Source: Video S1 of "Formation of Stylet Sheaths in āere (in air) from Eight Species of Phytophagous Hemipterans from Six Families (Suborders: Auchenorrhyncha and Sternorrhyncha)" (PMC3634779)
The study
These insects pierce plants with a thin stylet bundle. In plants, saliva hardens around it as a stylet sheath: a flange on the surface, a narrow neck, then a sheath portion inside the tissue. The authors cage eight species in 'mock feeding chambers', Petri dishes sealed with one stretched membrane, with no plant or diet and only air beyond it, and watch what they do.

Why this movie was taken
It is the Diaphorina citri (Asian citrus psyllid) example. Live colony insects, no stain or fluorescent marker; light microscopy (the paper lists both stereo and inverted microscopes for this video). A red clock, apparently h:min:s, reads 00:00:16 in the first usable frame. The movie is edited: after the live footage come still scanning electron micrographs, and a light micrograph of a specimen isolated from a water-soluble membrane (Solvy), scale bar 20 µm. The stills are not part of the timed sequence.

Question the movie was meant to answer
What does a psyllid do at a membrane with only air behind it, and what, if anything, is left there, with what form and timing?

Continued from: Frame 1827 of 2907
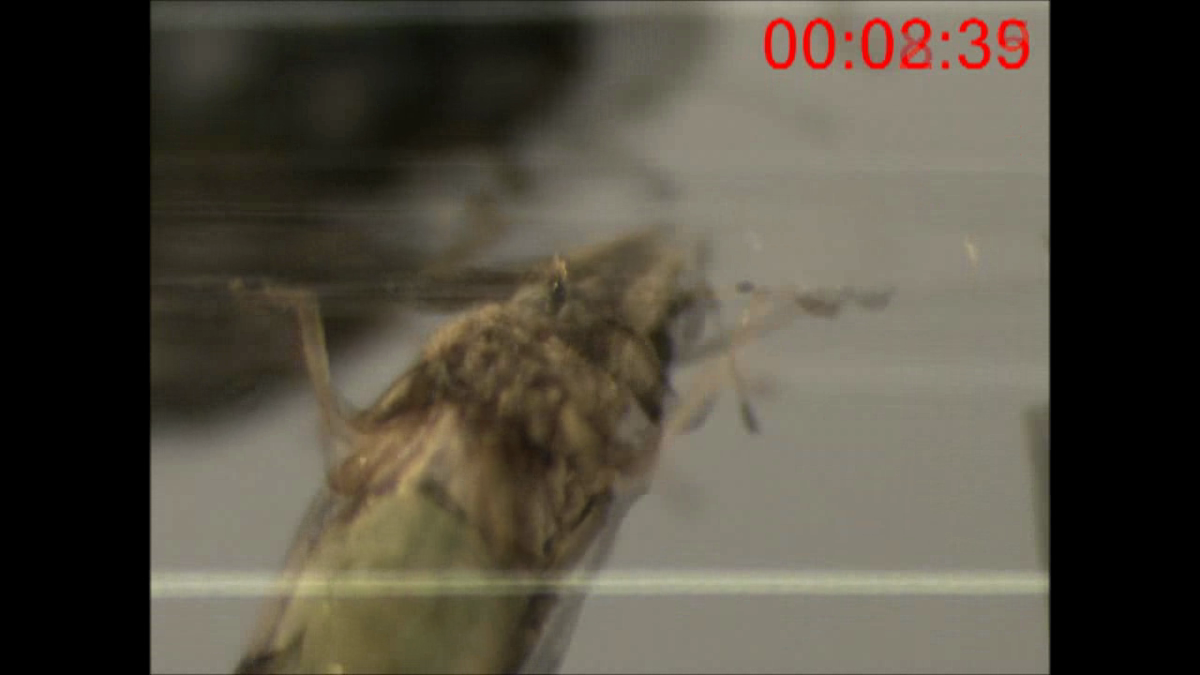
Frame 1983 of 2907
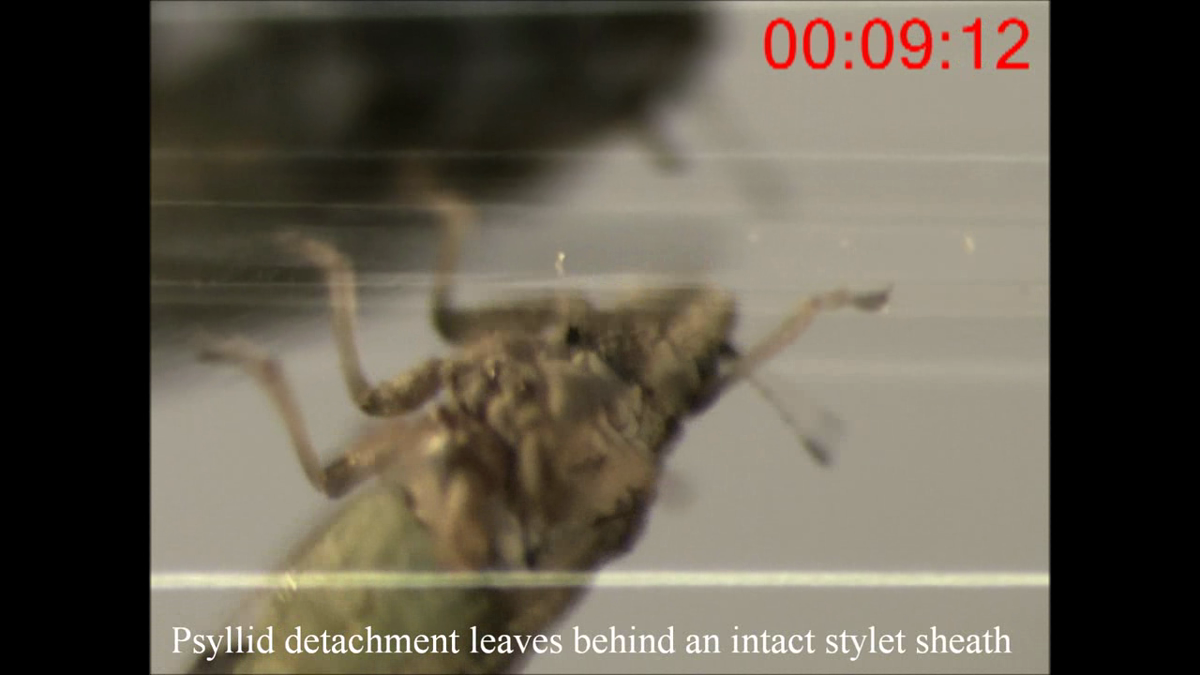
The psyllid has now withdrawn and left its hardened saliva on the membrane. It was still on the site from 8:36 to 8:39, with the probe as straight and as long as at 1:51, so the dissolve skipped about six minutes, the pulling near 2:27 did not free it, and little visible growth followed the stiffening. By 9:11, after another cut, its dark labial tip sits clear of the glint, which keeps its place on the membrane while the body shifts slightly at 9:12. This helps settle my earlier doubt: what remains is not the living stylets, and the authors' caption calls it "an intact stylet sheath".

The stylets probably slid out of a set sleeve that grips the membrane, through its flange, more strongly than it grips their smooth cuticle. The deposit keeps about the full length of the probe without slumping, so the saliva holds a shape with no plant tissue as mould, and a mere puncture scar is unlikely. Its form does look different: a slim, slightly kinked stalk now ends in a rounder knob. The sleeve may have relaxed once its stylet core left, or the paler background may show its outline better. I cannot resolve flange, neck or hollow core here. The release itself falls in the cut, at 8:39 to 9:11.

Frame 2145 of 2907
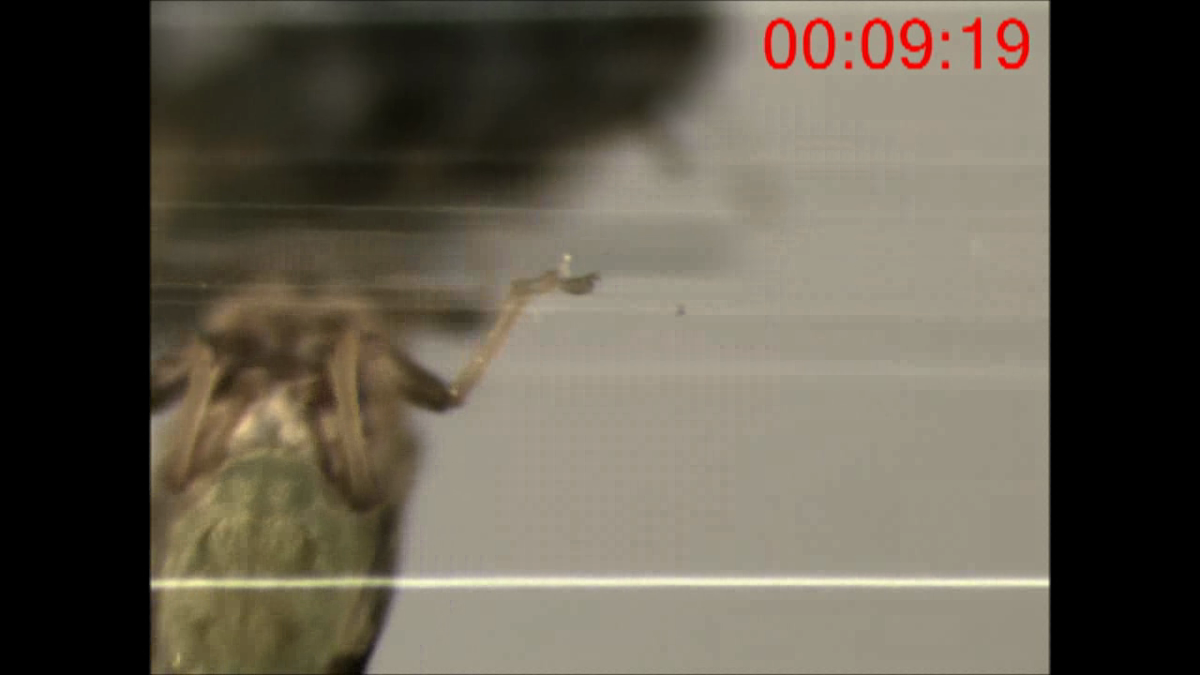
The psyllid is walking away from its probing site and leaving the saliva deposit behind. From 9:13 to 9:17 it swings its body round, lifting and replacing its legs in turn, and by 9:19 its thorax and head lie well to one side. The deposit keeps essentially the same place on the membrane, apart from a moment near 9:17 when a focus change hides it. This strengthens the case that it belongs to the membrane, and shows that the insect can now step freely, unlike during the tethered pulling near 2:27.

No thread of saliva is visible stretching from the retreating insect, as would fit material that had set before release, although a very fine strand could escape notice. From 9:18 one foot lies over or beside the deposit's base without displacing it. That is a weak test of strength: the foot is probably on the insect's side, where only a flange could be touched, and contact is uncertain. The same slim stalk with a rounder knob at its end, seen at 9:11, returns when focus recovers, so the knob is probably part of the sheath's form and not a blur.

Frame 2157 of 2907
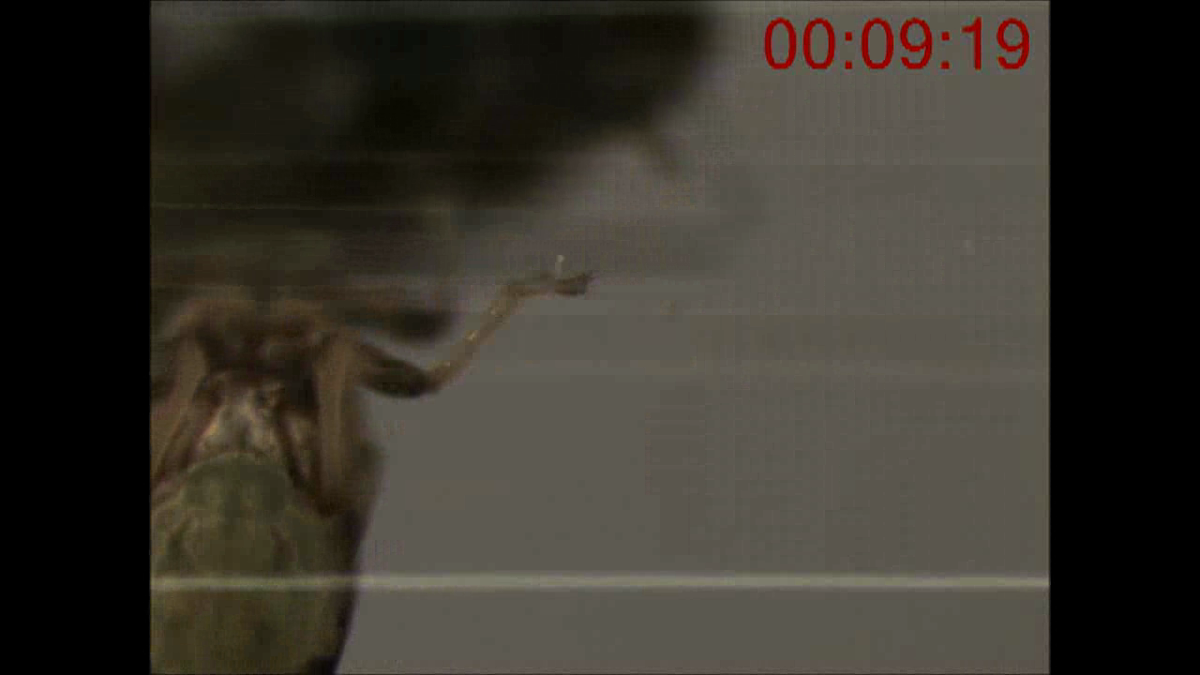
The psyllid is still walking off, and the live record fades out with its saliva deposit left in place. In under a second, with the clock still at 9:19, the thorax and abdomen move farther from the site while the foot beside the glint stays planted. Its leg straightens as the body draws away, as in the stance phase of an ordinary step, with nothing visibly holding the mouthparts back.

The glint and a nearby speck on the film make nearly the same small shift, much smaller than the body's, which is further evidence that the deposit is fixed to the membrane. It remains narrow and upright beside the foot; its dimming is only the fade.

The live footage therefore supports a persistent, anchored deposit left after roughly nine minutes at the site, counting from the captioned labial contact. It cannot show whether that deposit has a flange, neck and hollow core, which needs higher magnification.

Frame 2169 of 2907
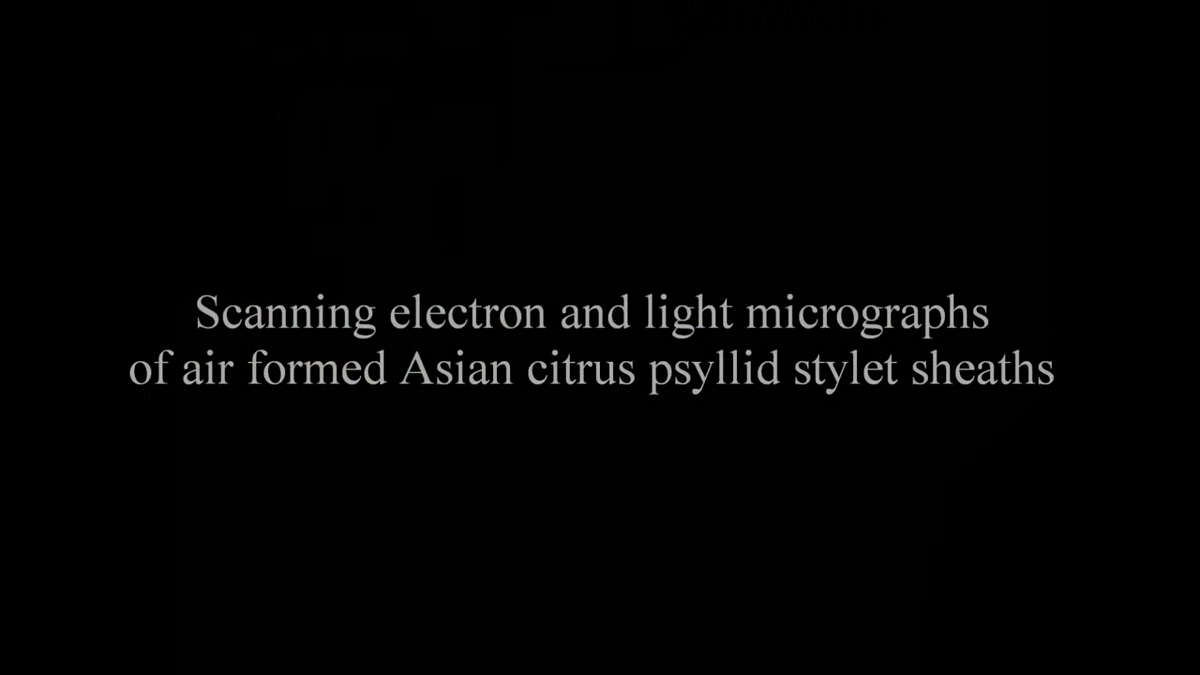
The psyllid's timed record ends here, at 9:19: it takes no further resolvable step as the picture fades, and its deposit shows no change before it is lost from view. The authors' title now introduces micrographs of "air formed" sheaths. That is their identification, and the plural leaves open whether any of them is the deposit just filmed.

The stills can test form, not timing. If the saliva set around the stylets, it should keep a narrow tube or the trace of a canal where they slid out, and a collar on the membrane would explain the anchorage seen during pulling. Separate lobes would suggest saliva released in pulses as the stylets advanced, whereas a smooth sleeve would fit steadier flow or liquid that levelled before setting. A shapeless blob would weaken the idea that the insect shapes its sheath without plant tissue. Drying for electron microscopy could shrink or wrinkle the surface.

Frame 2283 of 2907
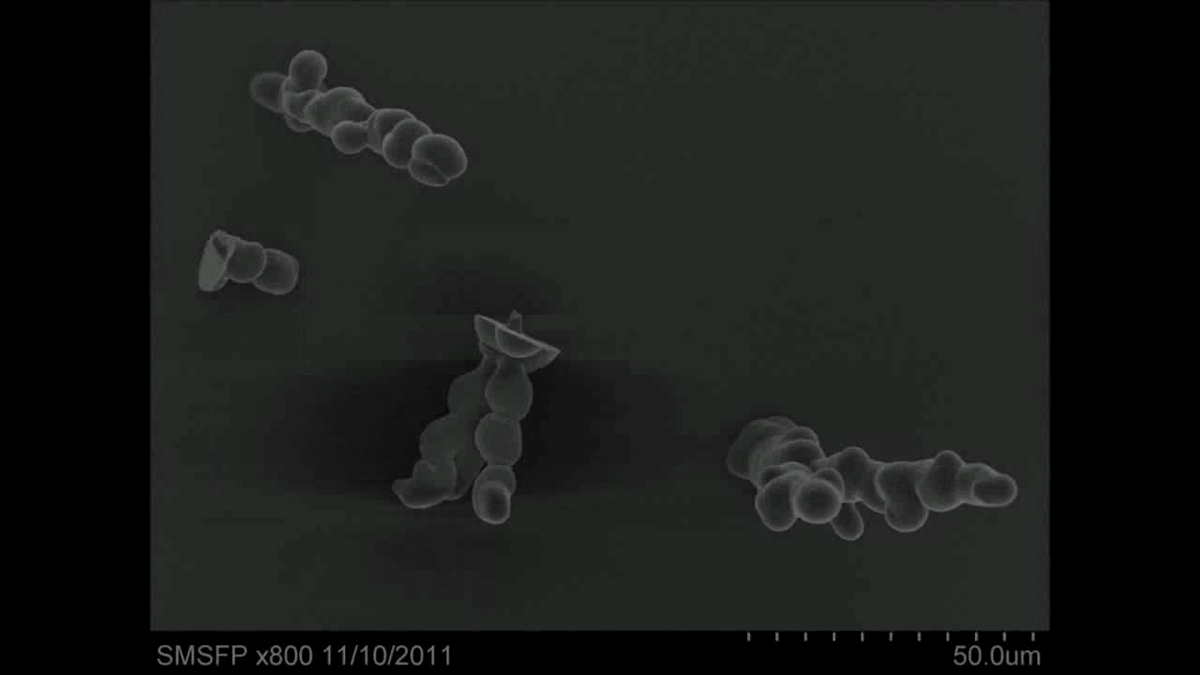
The psyllids' saliva has set in air as strings of rounded beads, according to this electron micrograph, so plant tissue is not needed as a mould. The beads are several micrometres wide and the longer sheaths reach about 40 to 50 µm by the scale bar. One sheath carries a thin, saucer-like plate about 15 µm across, joined to its beads by a narrow neck. The plate may be the flange, or saliva that spread flat against the air side of the membrane before the stylets advanced. Either would fit the anchor inferred from the pulling.

The beads keep distinct boundaries where they overlap, which suggests repeated pulses: saliva rounds up by surface tension, partly sets, then the stylets push on and add the next. Aphids are described as building sheaths this way, drop by drop, leaving a "pearl necklace" [PMC3462764]. A liquid coating can also break into beads, but side lobes and two chains apparently sharing one plate fit partial withdrawal and redirected probing better. This weakens my suggestion of a thin film setting later as one piece.

The two-bead piece ends in a flat face, so it could be a short probe cast against the membrane, or a broken fragment. No stylet canal is resolvable.

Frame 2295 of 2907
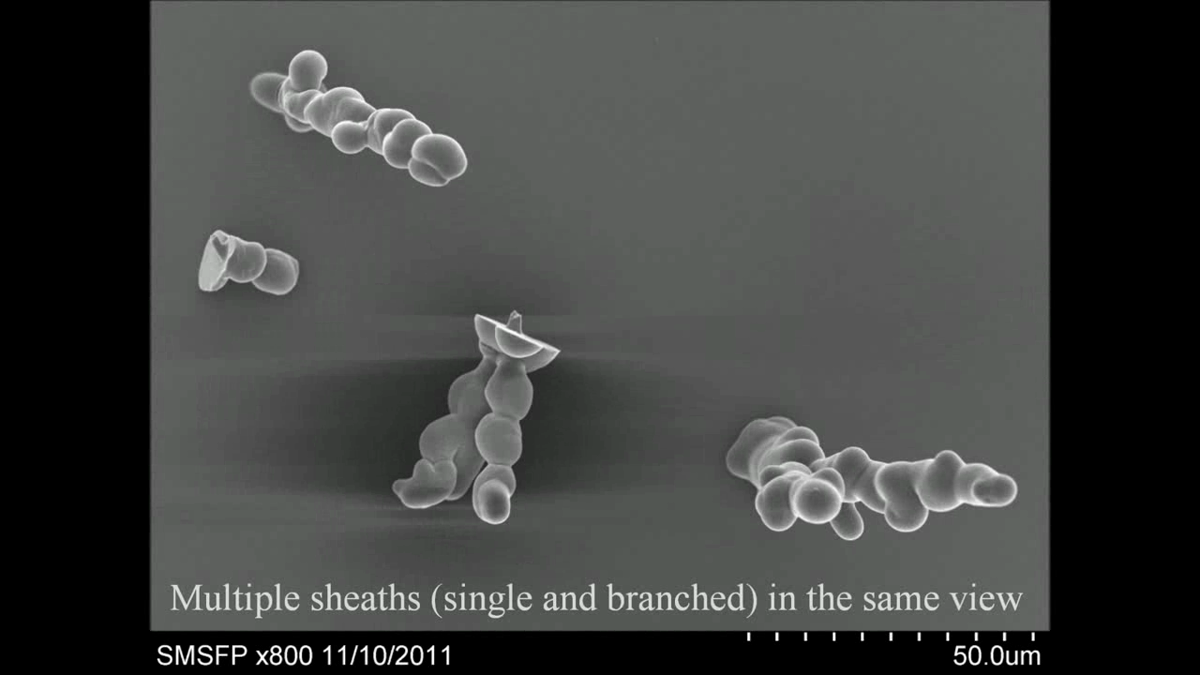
The psyllids' sheaths are fixed specimens here, so nothing grows; the fade-in only makes their form easier to read. The authors' new caption, "single and branched", supports my reading that some stylet bundles were partly withdrawn and pushed out again along a new path. In plants, branching accompanies searching for phloem. If these are true branches, redirection needs neither cell walls to deflect the stylets nor sap to guide them, so it is probably built into the insect's probing routine. Two neighbouring probes whose saliva fused remain possible, especially for the pair of chains beneath the saucer-like plate.

The beads have smooth, rounded surfaces with sharp creases between them, as expected if each was liquid long enough to round up but had firmed before the next met it. A peg a few micrometres tall rises from the plate's flat face, on the side away from the beads. It could be the stump of the neck that ran through the membrane, which would make the plate a cast of the membrane's air side and leave the true flange broken off. If the plate is the flange, the peg may instead be saliva drawn up around the stylets at the labial tip. The hollows at some ends could be stylet exits or collapse during drying; no continuous canal is visible.

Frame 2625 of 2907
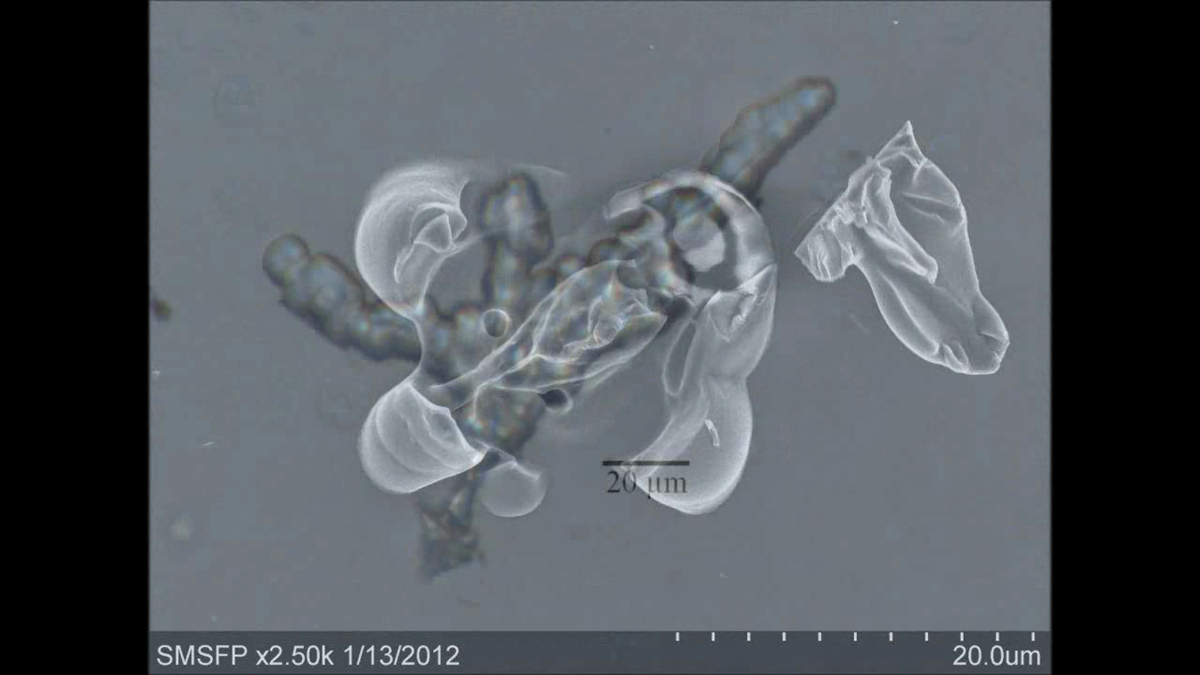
Psyllid sheath saliva can set into a many-armed tree, which strengthens the case for repeated partial withdrawal and redirected probing. One sheath is mainly a single long chain with coiled side lobes at one end. In another, about 90 µm from end to end, numerous beaded arms leave a crowded hub, too many for my fused-neighbours alternative to explain easily. Some segments are long and sausage-like, so my bead-per-pulse picture was too uniform: stroke length or the saliva released per stroke probably varies.

The captioned flange, roughly 25 µm across, is not the neat plate seen before, which makes it likelier that the plate formed on the air side. It has several smooth, rounded lobes around a pleated centre, perhaps soft saliva squeezed out and creased at the labial tip. Its small round pits could be burst bubbles; the torn edges and separate folded flake may be preparation damage.

A branched specimen in light microscopy now dissolves in over the flange, at a different scale. If this is the Solvy specimen, its survival after the membrane dissolved suggests water-insoluble saliva, favouring cross-linking over simple drying.

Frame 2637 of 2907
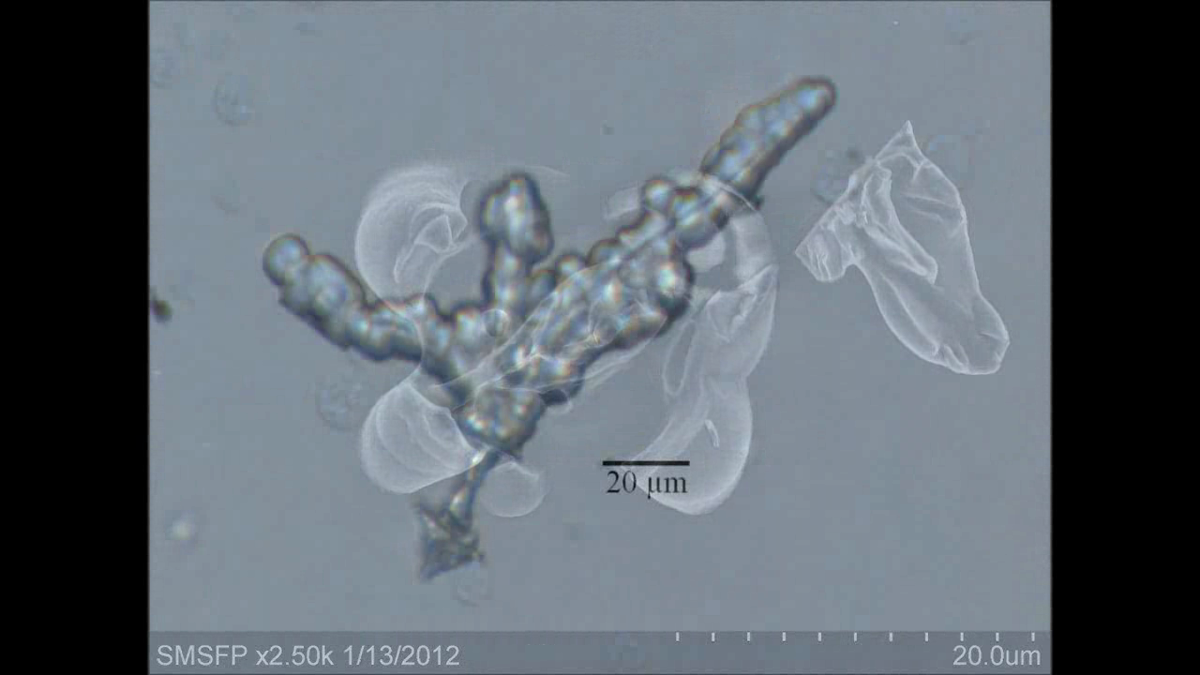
The psyllid's sheath appears here as one connected structure: several beaded arms meet at a hub, which narrows to a slender neck ending in a crumpled piece that is probably the flange. This is a fixed form becoming clearer as the flange micrograph fades, not growth. The 20 µm bar matches the Solvy specimen, so the saliva probably survived while the membrane dissolved. That fits insoluble, cross-linked protein, although aggregation without cross-links could also resist water.

All the arms converge on a single neck, which argues against fused neighbouring probes in this specimen. The stylets probably went through one puncture, then were partly withdrawn and redirected from near the hub. The neck, only a few micrometres wide, would sit in the membrane between wider saliva on both sides, supporting the rivet idea.

The longest arm reaches roughly 100 µm from the hub. A faint straight line along part of it could be the stylet canal or a seam between rows of beads.

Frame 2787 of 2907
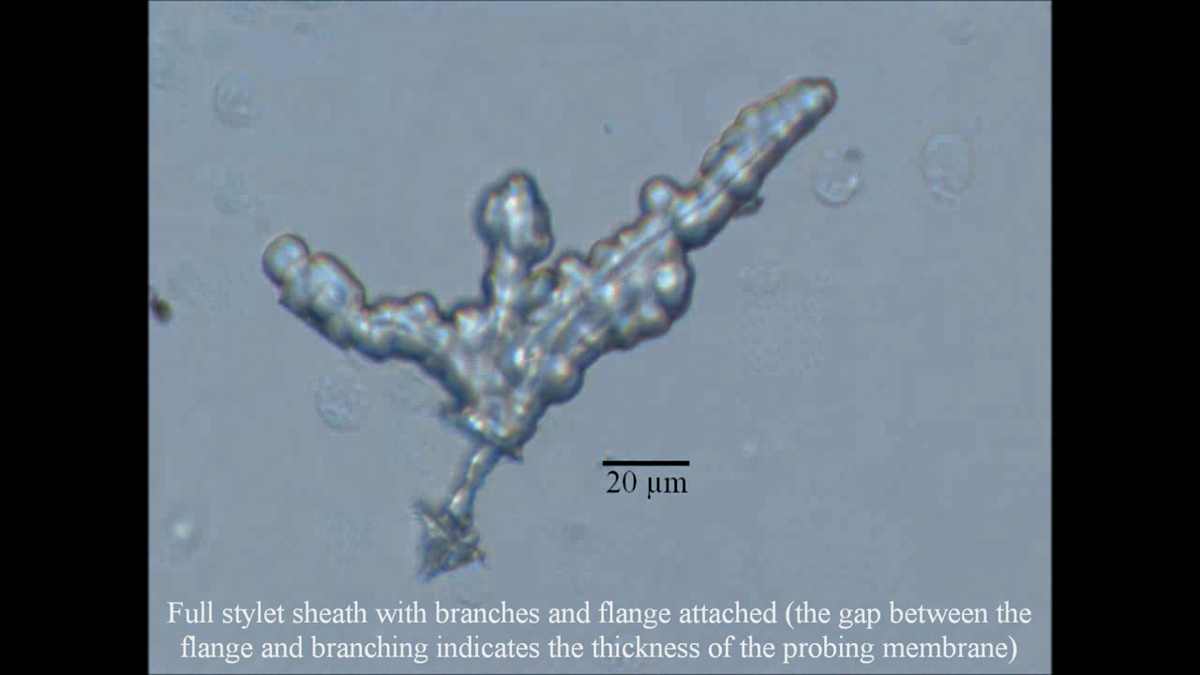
The psyllid's sheath records how it was built, and nothing changes in this fixed specimen beyond the earlier image clearing. The authors' caption reads the gap between flange and branching as the membrane's thickness. By the scale bar the neck is about 15 to 17 µm long and a few micrometres wide, so saliva confined in the puncture apparently set as a thin rod. Just beyond it, the hub starts at a nearly flat base roughly 20 µm across, probably a cast of saliva that spread against the far face of the membrane. The saucer-like plate and peg seen earlier are probably this same part, with only a stump of neck left. Wide ends on both sides of a narrow neck would explain the grip during pulling.

A fine, straight line, in places double, now runs along much of the longest arm, and fainter ones fan out from the hub. This favours stylet canals over the bead seam I allowed earlier, although a hollow core is not proven. Several lines side by side would fit repeated strokes through one puncture, with the beads showing that saliva was added in steps.

